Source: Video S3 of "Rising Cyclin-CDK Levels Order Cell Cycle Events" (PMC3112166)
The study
The authors set the mitotic cyclin Clb2 at different fixed levels in single budding yeast cells (Saccharomyces cerevisiae) and follow by timelapse microscopy whether and when several mitotic events happen.

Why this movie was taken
It is one example from the spindle elongation (anaphase) assay. The strain lacks Clb1, Clb3 and Clb4; Clb2-YFP is made only when the hormone deoxycorticosterone is given, and Cdc20 (activator of the anaphase promoting complex, needed to degrade Clb2) is made only without methionine. Cells were depleted of both, given a hormone pulse to make Clb2-YFP, held two hours, then washed free of methionine so that Cdc20 returned, and filmed on agar at 30°C. Cyan is Tub1-CFP (tubulin), used to score the spindle; grey appears to be phase contrast, as in the paper's figures. Clb2-YFP is not evidently displayed, and this cell's Clb2 level is not stated for the video. Single panel, 3 min per frame, 38 frames (about 111 min); no clock or scale bar.

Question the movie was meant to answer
What happens to the tubulin signal in this cell after Cdc20 is restored, and when?

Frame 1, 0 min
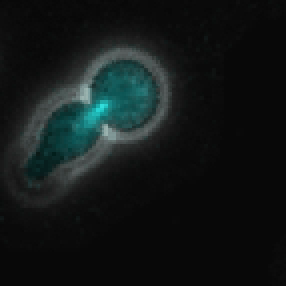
This budding yeast cell is poised at metaphase, with a short spindle lying through the neck between its two cell bodies. Tub1-CFP joins microtubules as α-tubulin, so the compact bar, roughly half as long as the round body is wide, reports bundled spindle microtubules. The diffuse glow is probably mostly unpolymerised tubulin. The round body is probably the mother and the long, tapered one the bud: cells short of mitotic cyclin are known to keep growing at the bud tip instead of switching to even expansion, which fits the earlier Clb2 depletion.

Normally Clb-Cdk1 builds the bipolar spindle. Cdc20 then activates the anaphase promoting complex, which destroys securin; separase is freed and cleaves cohesin, and the spindle, no longer held by linked sister chromatids, is pushed apart by midzone motors. Later, falling Cdk1 activity allows spindle disassembly and cytokinesis.

Here Clb2 is the only one of the four mitotic cyclins available, and methionine washout has just restored Cdc20 synthesis. The experiment asks whether, and how soon, the spindle elongates at the Clb2 level this cell holds, which the movie does not show. The short spindle fits a Cdc20 block that has not yet been released; chromosomes are not labelled, so cohesion is inferred.

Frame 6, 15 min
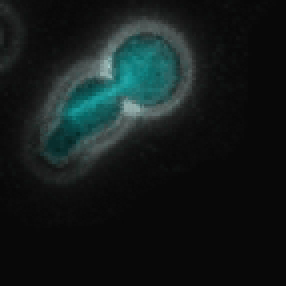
The spindle has entered anaphase: Cdc20 has evidently returned, and the Clb2 in this cell is enough to support elongation. Through 6 min the spindle stays short but shifts to the bud side of the neck, probably pulled by dynein on astral microtubules, as in other metaphase-arrested yeast. By 12 min it spans the neck with a bright end in each cell body, and by 15 min it is a thin bar about twice its starting length, running deep into the bud. The blurred tubulin at 9 min is probably a focus shift, so elongation can only be placed between 6 and 12 min.

Securin destruction and cohesin cleavage presumably released the sister chromatids, letting kinesin-5 motors slide midzone microtubules apart. The thinning fits kinetochore microtubules shortening, leaving fewer, overlapping interpolar ones. Elongation does not show that Clb2 has been degraded; the intact spindle suggests mitotic exit is still ahead.

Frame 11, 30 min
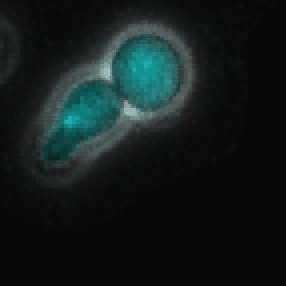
The cell has finished elongating its spindle and is taking it apart, so it has probably gone on to exit mitosis. At 18 min the spindle reaches its greatest visible length, from a bright end in the bud to about the middle of the mother, and is already faint at the neck. By 21 min the sharp bar is gone, 9 to 15 min after elongation began, leaving only a weak haze through the neck that fades over the next frames. The bar stays absent through 30 min, which argues against a brief tilt out of focus.

In other yeast work, falling Cdk1 activity and Cdc14 phosphatase switch on APC-Cdh1, which removes midzone proteins such as Ase1, while Aurora B and kinesin-8 help dismantle the microtubules. The bud focus at 27 and 30 min, and the weaker mother patch, are probably short microtubules at the separated spindle pole bodies.

Tubulin signal at the neck falls from about two thirds of the mother's at 21 min to under two fifths at 30 min. In another cell of this strain that never elongated its spindle, the main neck keeps a signal close to that of the cell bodies, so the growing gap here favours cytokinesis. In wild-type cells the cytokinetic ring contracts only after the spindle is dismantled (PMC4957831), which fits this order. Closure of the membrane is not shown, and Clb2 loss remains inferred.

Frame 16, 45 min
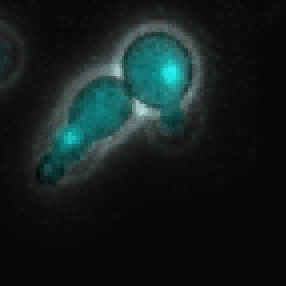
The mother has begun a new round of budding, which fits the earlier inference that it exited mitosis but does not by itself prove it. A small bud, barely hinted at 36 min, is visible beside the old neck from 39 min and larger by 45 min, so it appears about 15 to 18 min after the sharp spindle bar disappeared. Budding is known to need G1 cyclin (Cln)-Cdk1 activity and Cdc42-directed actin, and high Clb-Cdk1 opposes this polarised growth, so Clb2 activity is probably low.

However, another cell of this strain, which received Clb2 and Cdc20 but did not elongate its spindle, also grew new buds while its short spindle persisted. Here, the lost spindle and the gap at the neck are therefore stronger signs of mitotic exit than the bud. The site beside the old neck fits axial budding.

The daughter's narrow tip also extends into a small knob by 39 to 45 min, either a new bud or renewed apical growth.

Its microtubule focus moves toward that tip. The mother's focus becomes sharp beside its new bud at 42 min, then lies away from it at 45 min. Kar9-guided astral microtubules probably explain the approaches, but the foci could be single poles, duplicated poles or short spindles; the sharpening may partly be focus.

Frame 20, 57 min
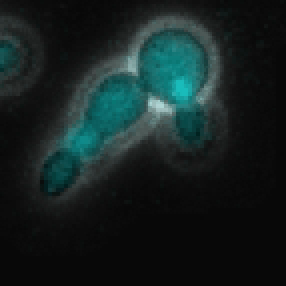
Mother and daughter are now both growing buds, which suggests that each runs its own budding cycle with Cln-Cdk1 active. The mother's bud lengthens steadily through 57 min. The daughter's tip knob swells into an oval body set off by a constriction, which favours a true bud over renewed apical growth. New daughters usually bud later than mothers because they must first reach a critical size; this one grew large during the arrest, which probably removed that delay. Its use of the far tip may reflect polarity left over from apical growth. In other cells of this strain, undivided and arrested, buds also form on the tips of earlier buds, so tip budding alone does not show that the daughter has separated.

The mother's microtubule focus reaches the new neck at 48 min, sits back along the cell's side at 51 min, then returns and stays near it at 54 and 57 min, probably positioned by astral microtubules through Kar9. The daughter's focus stays near its own bud neck but dims, perhaps from defocus. Neither cell shows a long spindle. With hormone gone and no other mitotic cyclin, the spindle poles probably duplicate without separating, though this resolution cannot show it.

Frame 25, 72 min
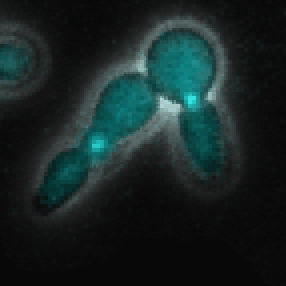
Both cells keep growing their buds but show no sign of building a mitotic spindle, which fits a new cycle running on Cln-Cdk1 with little or no Clb2. Each bud gains mainly length, becoming a narrow oval by 72 min. Clb2-Cdk1 is known to switch bud growth from the tip to even expansion (PMC2714844), so prolonged tip growth is expected when it is low. It need not be continuous: in a cell of this strain given no Clb2, the polarity protein Spa2 left the bud tip after about 20 min and later re-formed there. Young buds also grow at their tips, so the shape alone is not proof of Clb2 loss.

The mother's microtubule focus stays near the neck, backs away at 63 to 66 min and returns by 69 min, probably moved by astral microtubules. The daughter's focus fades at 60 min, then reappears at its neck, supporting defocus. By 72 min each is a compact spot, about half to two thirds as long as the starting metaphase bar. This favours unseparated poles, though a spindle seen end-on or a very short one remains possible.

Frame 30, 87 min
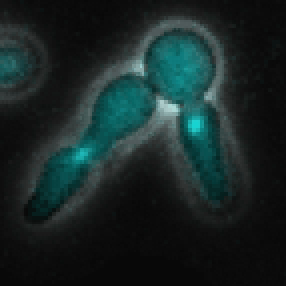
Both cells are now moving their compact microtubule organising centres through the bud necks, still with no long spindle. The mother's focus backs off at 75 min, enters its bud at 78 min and stays there through 87 min. The daughter's shuttles instead: into the bud at 78 min, back in the cell body at 81 min, and at the neck again by 84 to 87 min.

These larger excursions suggest active pulling, probably by cortical dynein on astral microtubules. They do not tell whether the poles have separated: in another cell of this strain, a clear short bipolar spindle also jumps between cell bodies within one 3 min frame. The better clue is the size of the foci, which stay compact and match the single spot seen in a third cell of this strain before it built its spindle. The nucleus probably travels with its pole, but it is unlabelled.

The daughter's focus looks slightly elongated at 87 min, which could be a very short spindle or an attached astral bundle. The mother's bud grows by about half its length in this interval without widening, staying near half the mother's width, which fits persistent apical growth and perhaps low Clb2 activity. The daughter's bud lengthens less.

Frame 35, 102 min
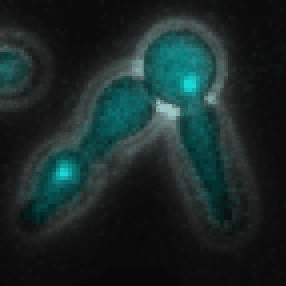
Both cells still move their microtubule organising centres through the bud necks as single units, without making a visible spindle. The mother's focus returns from the bud to the cell body between 87 and 90 min, then stays on the mother side near the neck, backing off slightly by 102 min. The daughter's focus goes the other way, entering its bud by 90 min and remaining there. Neither leaves a second focus behind and both stay compact, which favours unseparated poles, although a very short spindle could travel the same way.

The mother's return suggests that astral microtubules also reach the mother cortex, where dynein can pull back, or that they push against the bud wall as they grow.

The mother's bud keeps lengthening, now about 1.4 times the mother's own width; the daughter's bud changes little. More than an hour after budding, wild-type cells would usually have a bipolar spindle, so its absence fits too little Clb2 to build one. In other work, yeast lacking Clb1 to Clb4 separates its spindle poles poorly and late (PMC2865516).

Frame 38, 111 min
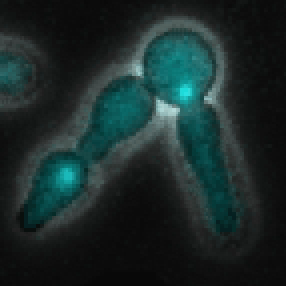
Both cells end the movie with narrow buds, each with one compact microtubule focus and no visible spindle. The mother's focus drops through the neck to the bud side at 105 min, is back in the mother by 108 min and stays beside the neck at 111 min. This reversal within 3 min per step fits opposing pulls or pushes on astral microtubules from both compartments, acting on poles that probably remain unseparated. The daughter's focus stays in its bud. The mother's bud is still lengthening and the daughter's has a narrow tip, which fits weak Clb2 activity without proving it.

For the question asked, the original spindle elongated between 6 and 12 min and its sharp bar was gone by 21 min, so this cell had enough Clb2 for anaphase. The paper's contrasting cell, treated the same way, kept a short spindle throughout, so the elongation seen here is not an automatic result of the treatment. The later failure to build a spindle probably reflects Clb2 destruction without resynthesis. Clb2 itself was never shown, and one cell cannot define the threshold.

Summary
Clb-Cdk1 builds the yeast spindle; Cdc20 then directs the anaphase promoting complex to destroy securin, freeing sister chromatids so midzone motors can push the poles apart. Falling Cdk1 activity later permits spindle disassembly and a new cycle.

This cell began with a short metaphase spindle at the neck, beside a tapered bud probably shaped by earlier cyclin shortage. The spindle elongated between 6 and 12 min, reached its greatest visible length at 18 min and had lost its sharp bar by 21 min. Tubulin signal at the neck then fell until about 30 min, which suggests cytokinesis. Mother and daughter budded from about 39 min, both probably on Cln-Cdk1. Budding alone does not prove mitotic exit, because another cell of this strain budded repeatedly with its short spindle intact; spindle loss and the neck gap are the stronger evidence.

Through 111 min the mother's bud grew long at a steady width, the daughter's less so, and neither cell built a visible spindle. Each kept one compact microtubule focus, and these moved through the new necks from 78 min, probably pulled by astral microtubules. This fits Clb2 destroyed and not remade, but Clb2 was not shown.

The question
After Cdc20 returned, the tubulin bar changed from a short metaphase spindle (0 to 6 min) to one spanning the neck by 12 min, about twice its starting length by 12 to 15 min. The 9 min frame is blurred, so onset is bracketed only by 6 and 12 min. The bar was longest at 18 min, had broken down to a faint haze at the neck by 21 min, and was replaced by separate foci, clearest in the bud at 27 to 30 min.

The movie answers clearly that this cell completed anaphase elongation and spindle disassembly, unlike the paper's contrasting cell, whose spindle stayed short throughout. It answers timing only partly, since times run from the start of filming, and it cannot say which Clb2 level sufficed.

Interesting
1. Single microtubule foci cross the new necks, and the mother's returns (78 to 90 and 105 to 108 min), without a visible spindle. Their compact size matches the spot seen in another cell of this strain before its spindle formed, so duplicated but unseparated poles are likely. The shuttling itself is not diagnostic, since a short bipolar spindle in the non-elongating cell shuttles too. I am moderately confident; a very short spindle could look similar. Labelled Spc42 and a nuclear marker, with dynein or Kar9 deleted, would test this.

2. The mother's bud elongates for over an hour, to about one and a half times the mother's width (39 to 111 min). Low Clb2 may leave Cln-driven apical growth running. Yet a cell of this strain given no Clb2 lost its tip Spa2 periodically and made a chain of short buds, so low Clb2 may not be the whole cause. The shape is clear, the cause uncertain. Imaging Clb2-YFP and Spa2 together, or giving hormone again, would test it.

3. The daughter buds from its far tip at about the same time as the mother buds (39 to 57 min). Arrested, undivided cells of this strain also bud from bud tips, so the site may reflect polarity left there, while its arrest-grown size may remove the usual daughter delay. The timing is fairly certain, the explanation tentative. Tracking Whi5 exit and Cdc42 in daughters of different sizes, with bud-site mutants, would test both.

